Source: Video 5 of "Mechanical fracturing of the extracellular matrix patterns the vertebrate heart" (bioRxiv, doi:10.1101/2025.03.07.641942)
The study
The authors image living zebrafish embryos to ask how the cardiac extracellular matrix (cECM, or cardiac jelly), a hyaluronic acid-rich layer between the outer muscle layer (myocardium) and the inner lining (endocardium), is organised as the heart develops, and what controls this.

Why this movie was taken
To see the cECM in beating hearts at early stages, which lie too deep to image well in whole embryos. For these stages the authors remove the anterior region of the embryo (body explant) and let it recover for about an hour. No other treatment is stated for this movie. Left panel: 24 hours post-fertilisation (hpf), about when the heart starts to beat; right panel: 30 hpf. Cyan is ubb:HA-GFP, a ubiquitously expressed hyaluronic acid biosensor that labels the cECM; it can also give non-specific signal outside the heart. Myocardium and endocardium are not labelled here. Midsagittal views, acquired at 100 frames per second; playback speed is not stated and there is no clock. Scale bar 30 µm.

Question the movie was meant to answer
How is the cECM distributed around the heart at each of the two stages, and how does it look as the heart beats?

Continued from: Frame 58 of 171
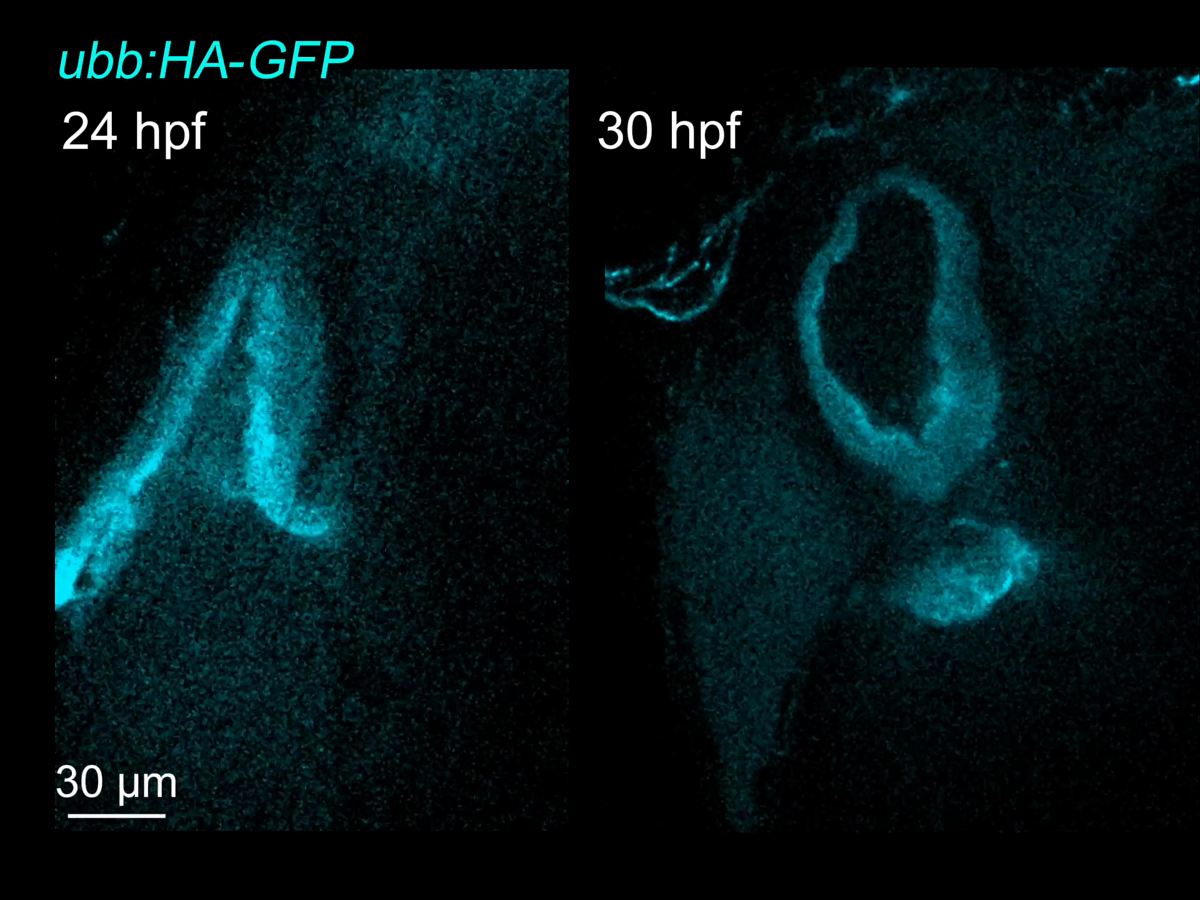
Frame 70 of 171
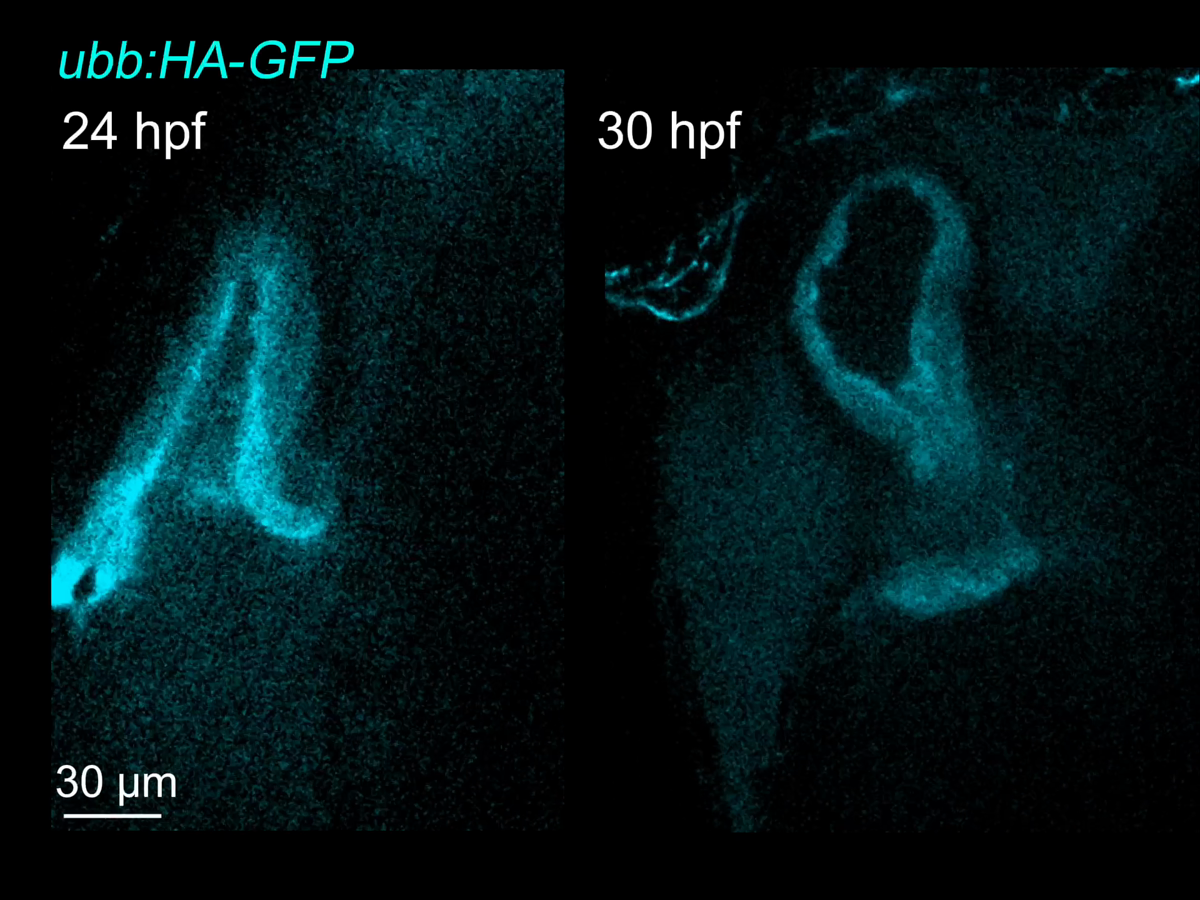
The 30 hpf chamber is again seen contracting first from its thick-walled end, but this is the same recorded beat replayed, so it adds no evidence that the beat is reproducible. The replay does show the onset clearly. That end of the lumen retreats by about 15 µm and its thick wall moves inward, while the far end barely changes. The jelly there draws into a tapering stalk pointing toward the neighbouring patch, which loses its folds and loop and spreads into a smoother, dimmer band, with faint HA signal appearing between them. The patch may be an adjoining chamber that relaxes as this one contracts, and the stalk may be matrix at their junction; movement through the plane could also contribute.

At 24 hpf, the tapered end relaxes last: its seam reopens into a thin slit and the rounded cap of jelly returns. This relaxation order supports the travelling wave. That recording then also returns to its first image, and the slight inward curve of the limb beside the wide end is the start of the same beat again. The join is smooth, so the recorded segment covers close to one full cycle.

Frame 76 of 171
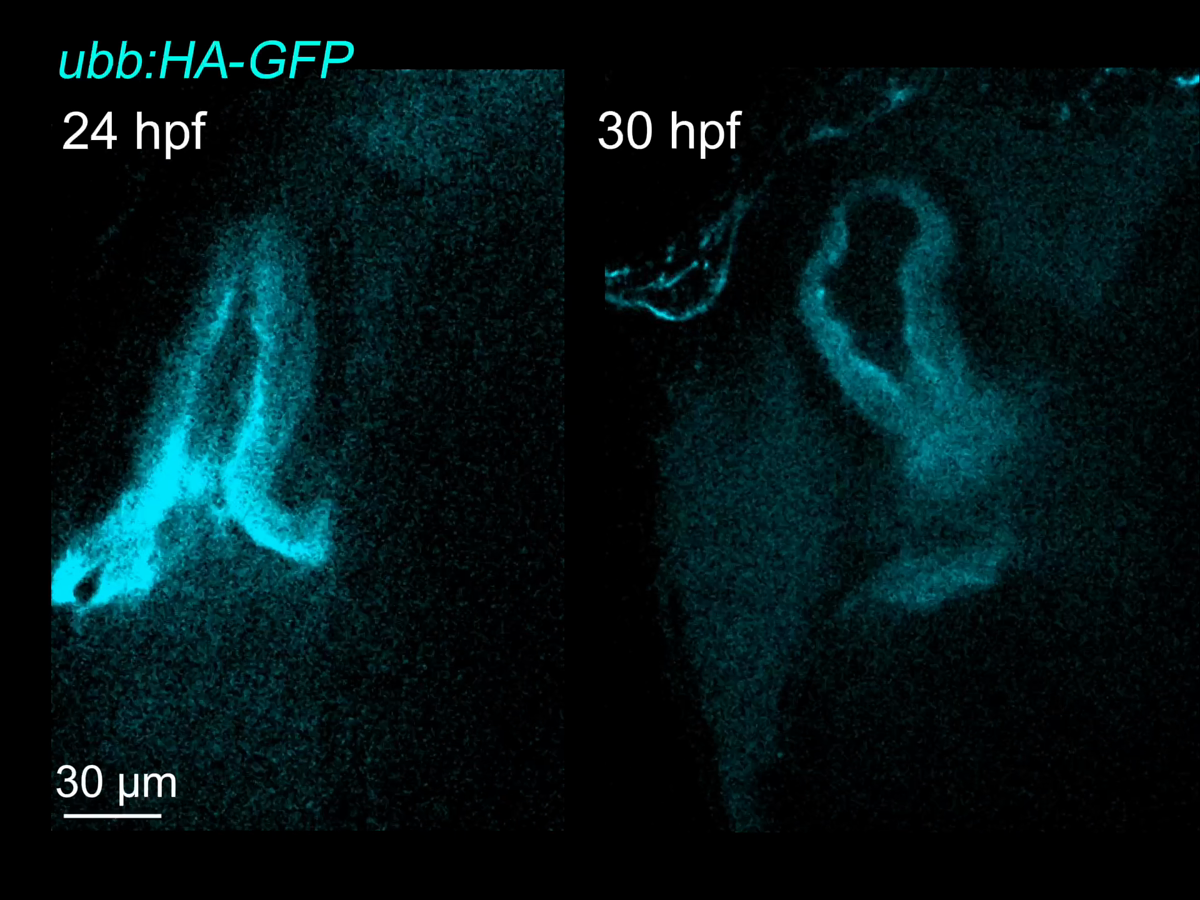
At 24 hpf, contraction begins at the wide end; this is the first beat shown again, so its matching start site cannot test whether the pacemaking region is fixed. The limb beside the HA-rich corner bows inward and thickens while the opposite limb moves to meet it, so a gap of roughly 20 to 25 µm shrinks to about 6 µm. Beyond this waist, the slit opens slightly into a spindle-shaped pocket and the tapered end hardly moves, so the squeeze is local at first. That makes the wide end the likely inflow, since pacemaker cells lie at the inflow of older zebrafish hearts (PMC5747520). The faint HA bridge already spanning the gap brightens, so jelly from the tube's roof or floor may be entering the plane and helping to fill the waist.

At 30 hpf, the replayed chamber keeps contracting: its lumen narrows by about a quarter and the thick wall indents. The stalk spreads into a diffuse fan as the neighbouring patch thins and dims, which fits either coupled chambers or a heart swinging as it beats.

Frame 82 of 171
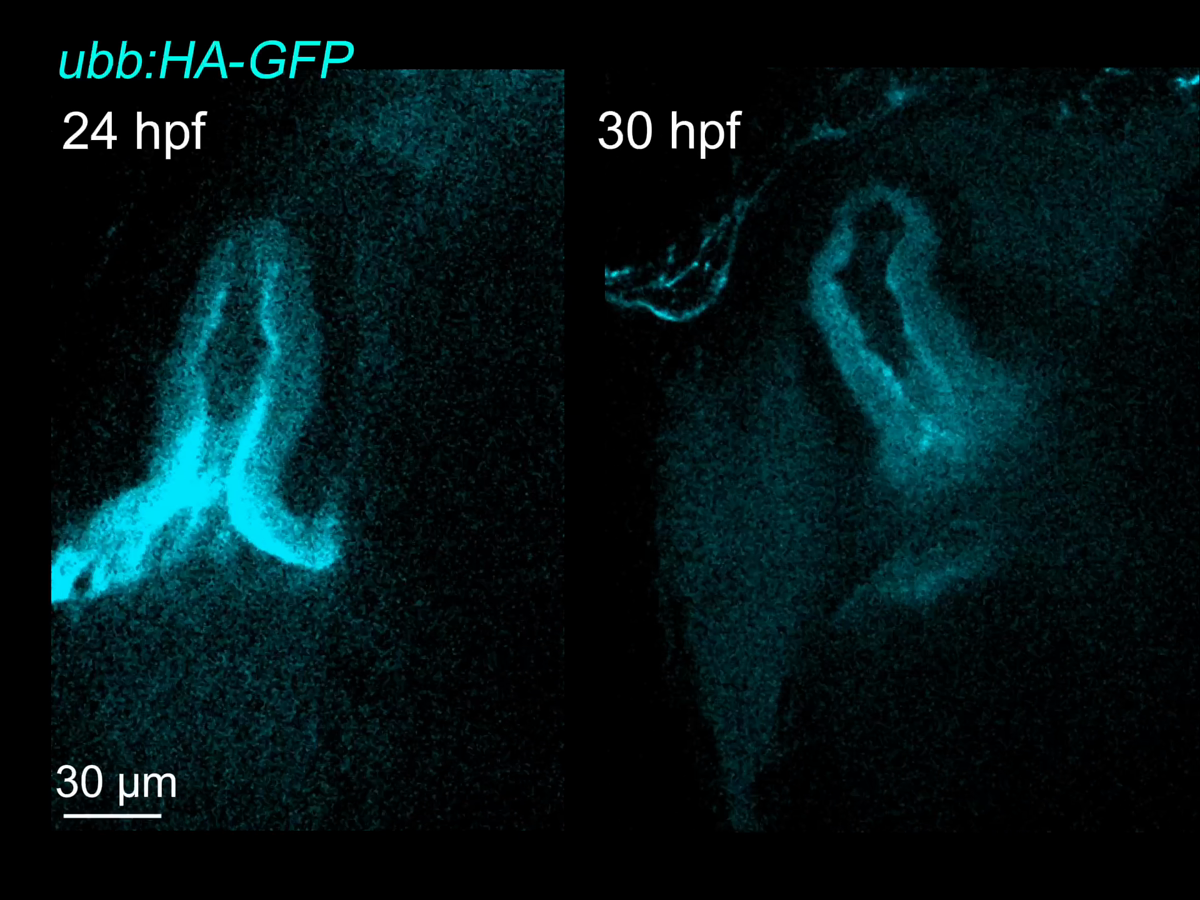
At 24 hpf, contraction closes the waist and probably displaces fluid into the tube beyond it. The last small dark gap between the jelly bands disappears as the opposite limb presses against the HA-rich side. Just beyond, the pocket widens by several micrometres to about 17-20 µm. Its narrow extension then opens beneath the rounded cap, where the bands had nearly touched. Distension spreading away from the closing waist fits a pressure pulse ahead of the contraction, although rotation of the tube could also widen this section. The inner edges stay sharp as they part, so the far jelly yields to the opening lumen while remaining a continuous lining.

At 30 hpf, contraction spreads along the chamber. The lumen loses about a third of its width and the far end narrows from outside too, so myocardial shortening is the likely driver. The inner margins converge into a seam ending in a dense HA spot, probably packed jelly. The neighbouring patch keeps dimming and spreading. Because both panels replay the beat already seen, the match with it cannot separate relaxation of the patch from movement out of the plane.

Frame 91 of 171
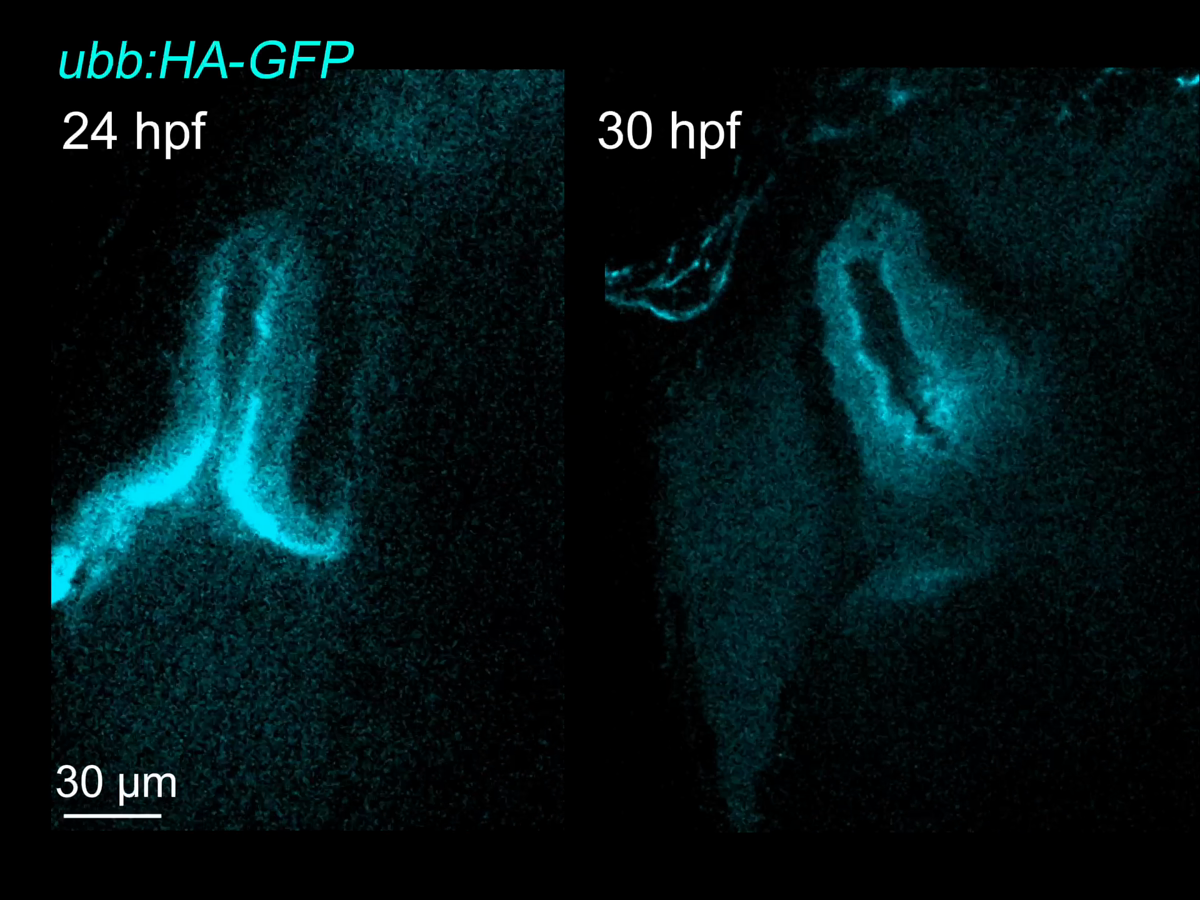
At 24 hpf, the wide end begins to relax while the middle of the tube is squeezed. A hazy HA bridge across the waist clears late in the interval, leaving a narrow dark gap. The frayed limb beside the HA-rich corner becomes a thin, smooth band, and the pocket beyond narrows from about 17-20 to 10 µm. Release at one end during squeeze farther on supports a travelling wave, with jelly spreading back after compression or leaving the plane.

At 30 hpf, late contraction draws the far end of the lumen back by 15-20 µm. The outer border there retreats only a few micrometres, so packed jelly probably occupies the vacated space, aided by any plane shift. The jelly along the thin wall is now about 12-15 µm thick, nearly double its resting value. The jagged cleft appears between two consecutive images at the thick-walled end; reopening or a swing through the plane could both produce it. Both hearts are still replaying one beat each, over loops of 66 and 57 frames. If the images were consecutive at the 100-per-second acquisition rate, those beats would last only about 0.2 s, against roughly 0.57 s expected from about 106 beats per minute at 24 hpf, with no significant change by 30 hpf (PMC13262856). The movie therefore gives no reliable heart rate.

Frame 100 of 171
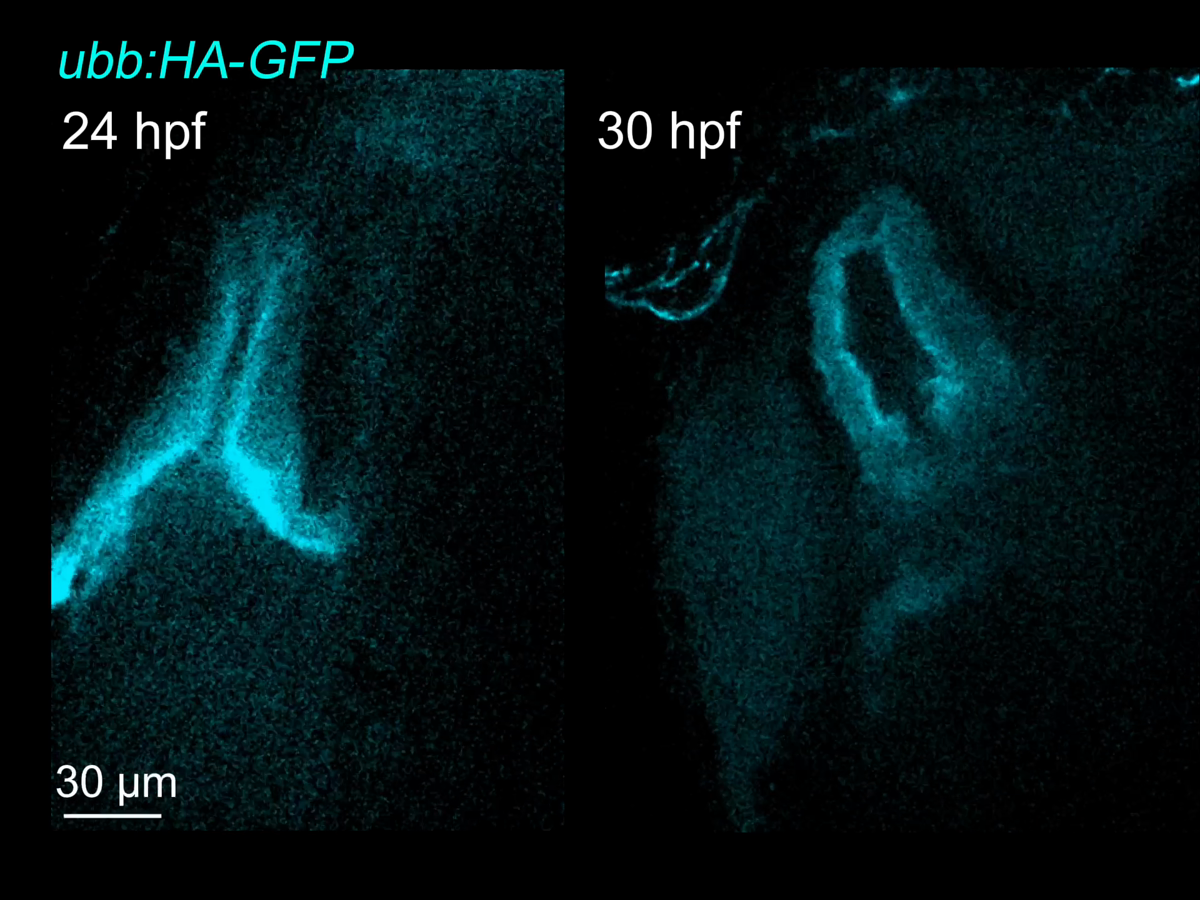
At 24 hpf, the squeeze moves up the tube while the wide end relaxes behind it. The limbs flanking the waist straighten and splay into a funnel whose apex shifts about 10 µm toward the tapered end. The slit ahead narrows from roughly 10 to 5 µm. Since the wide end opens as the distal slit closes, a travelling wave explains this better than uniform contraction, although the cap's fading still suggests some tilt out of plane.

At 30 hpf, the chamber has turned from contraction to relaxation. Its lumen widens by more than half, the inner folds begin to smooth, and the cleft grows stepwise into an opening as the HA-rich fan shrinks. This gradual growth favours real reopening, probably with refilling, over an edge simply swinging into view. The neighbouring patch bends into a hook as the chamber relaxes, so within this beat its shape changes together with the chamber's, by coupling or tugging. Both panels are replays, so they cannot show that this timing holds from beat to beat.

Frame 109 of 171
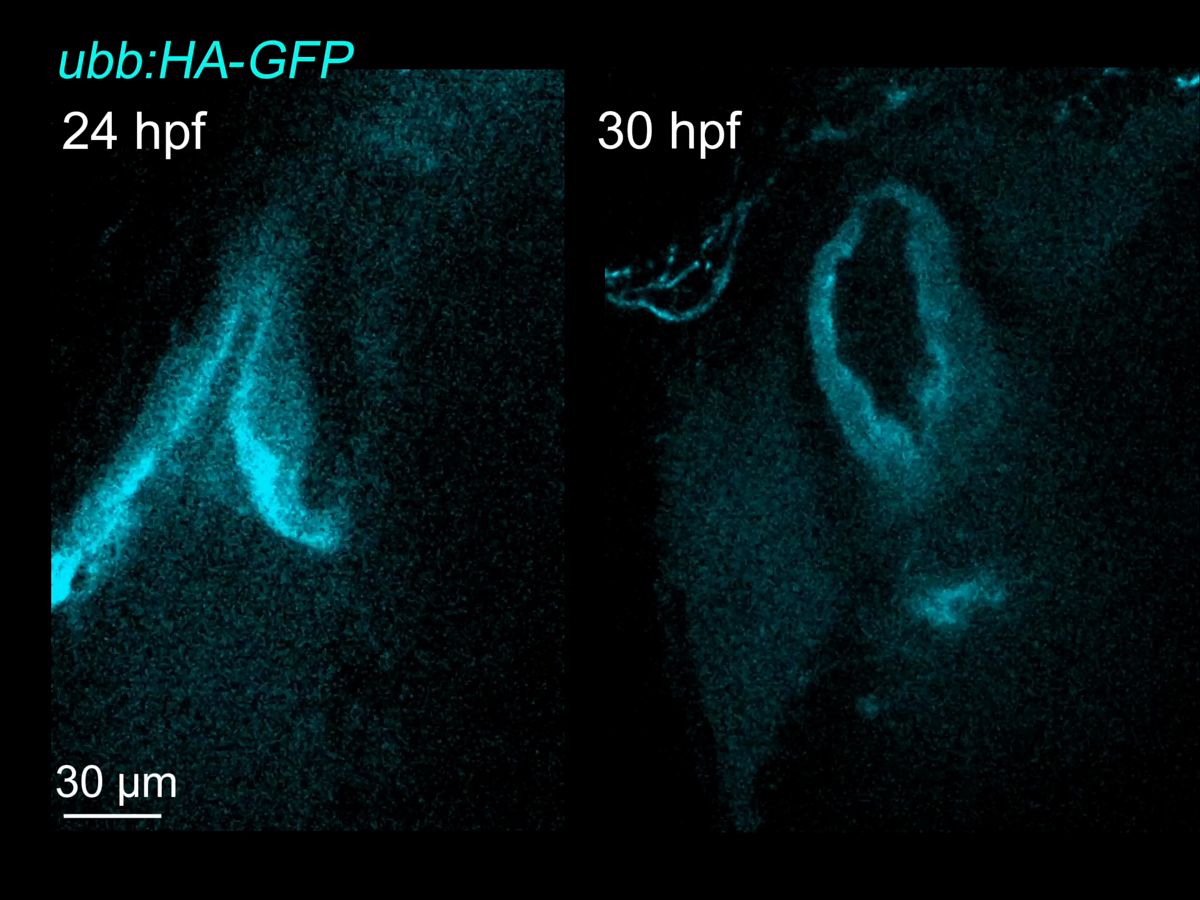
At 30 hpf, the chamber relaxes and probably refills: its lumen widens from about 17 to 25 µm and pushes roughly 12-15 µm back into the far end, where packed jelly had filled the space. The thin wall's jelly thins to about 9-10 µm and its folds smooth as the perimeter lengthens, while the opposite wall stays thick. A step in jelly thickness near the far end of the thin wall comes back into view, dividing a thicker pad from the thinner stretch beside it. The neighbouring patch loses its hook, then condenses into a bright mass, fitting a coupled chamber contracting in turn, or its return to the plane. The gap at the thick-walled end closes to a pointed tip as the lumen expands. Its earlier growth therefore cannot simply be read as a filling passage opening; a passage may instead be leaving the plane as the heart swings.

At 24 hpf, the wave probably reaches the tapered end. The funnel's apex advances about 15 µm, the limbs behind it straighten, and the far slit shortens to a seam as its cap fades. Tilt may exaggerate the distal closure. This is still the same recorded beat.

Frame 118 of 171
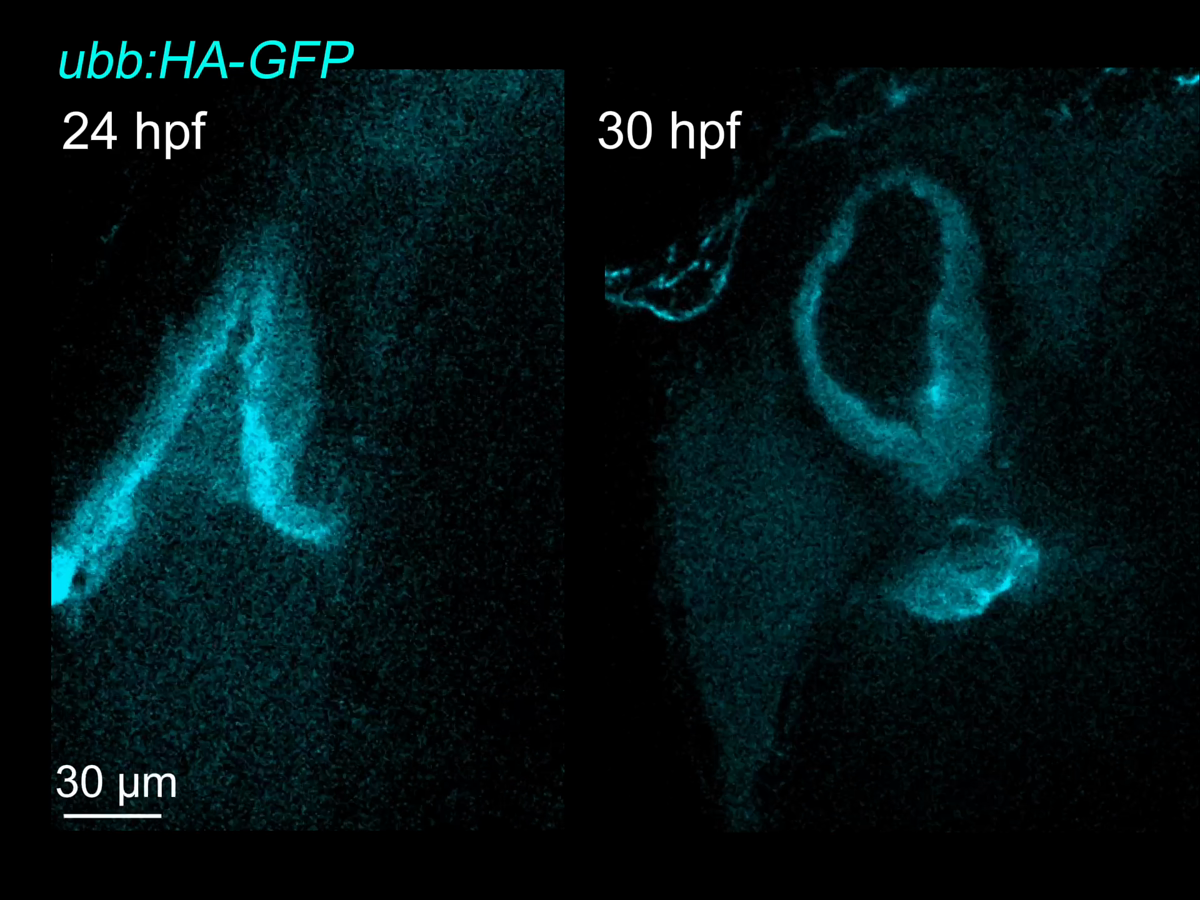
At 30 hpf, the chamber nears full relaxation. Its lumen reaches about 27 µm in width before the recording jumps back to its opening images, where it is about 33 µm; the sudden crisping of the thick-walled end and the patch's sharp-rimmed folds fall on that join, so they say nothing about how fast the heart moves. In the filled chamber the jelly is uneven on two scales. The thin wall is about 8 µm thick and the opposite wall grows from about 10 µm near the far end to 20 µm or more near the patch. Within the thin wall, a pad of about 10 µm ends abruptly beside a stretch of about 7 µm, and part of the far end is thinner still. Such steps look more like local thinning or breaks in the layer than a smooth gradient, although folding or an oblique cut remains possible. A small, dense HA focus stands out on the thick wall's inner face, perhaps a fold or a local matrix swelling.

At 24 hpf, the tube approaches rest. The limb beside the HA-rich corner straightens, widening the space behind the wave, while near the tapered end the bands still meet in a seam, leaving only a tiny pocket of lumen. This suggests that the tapered end relaxes last.

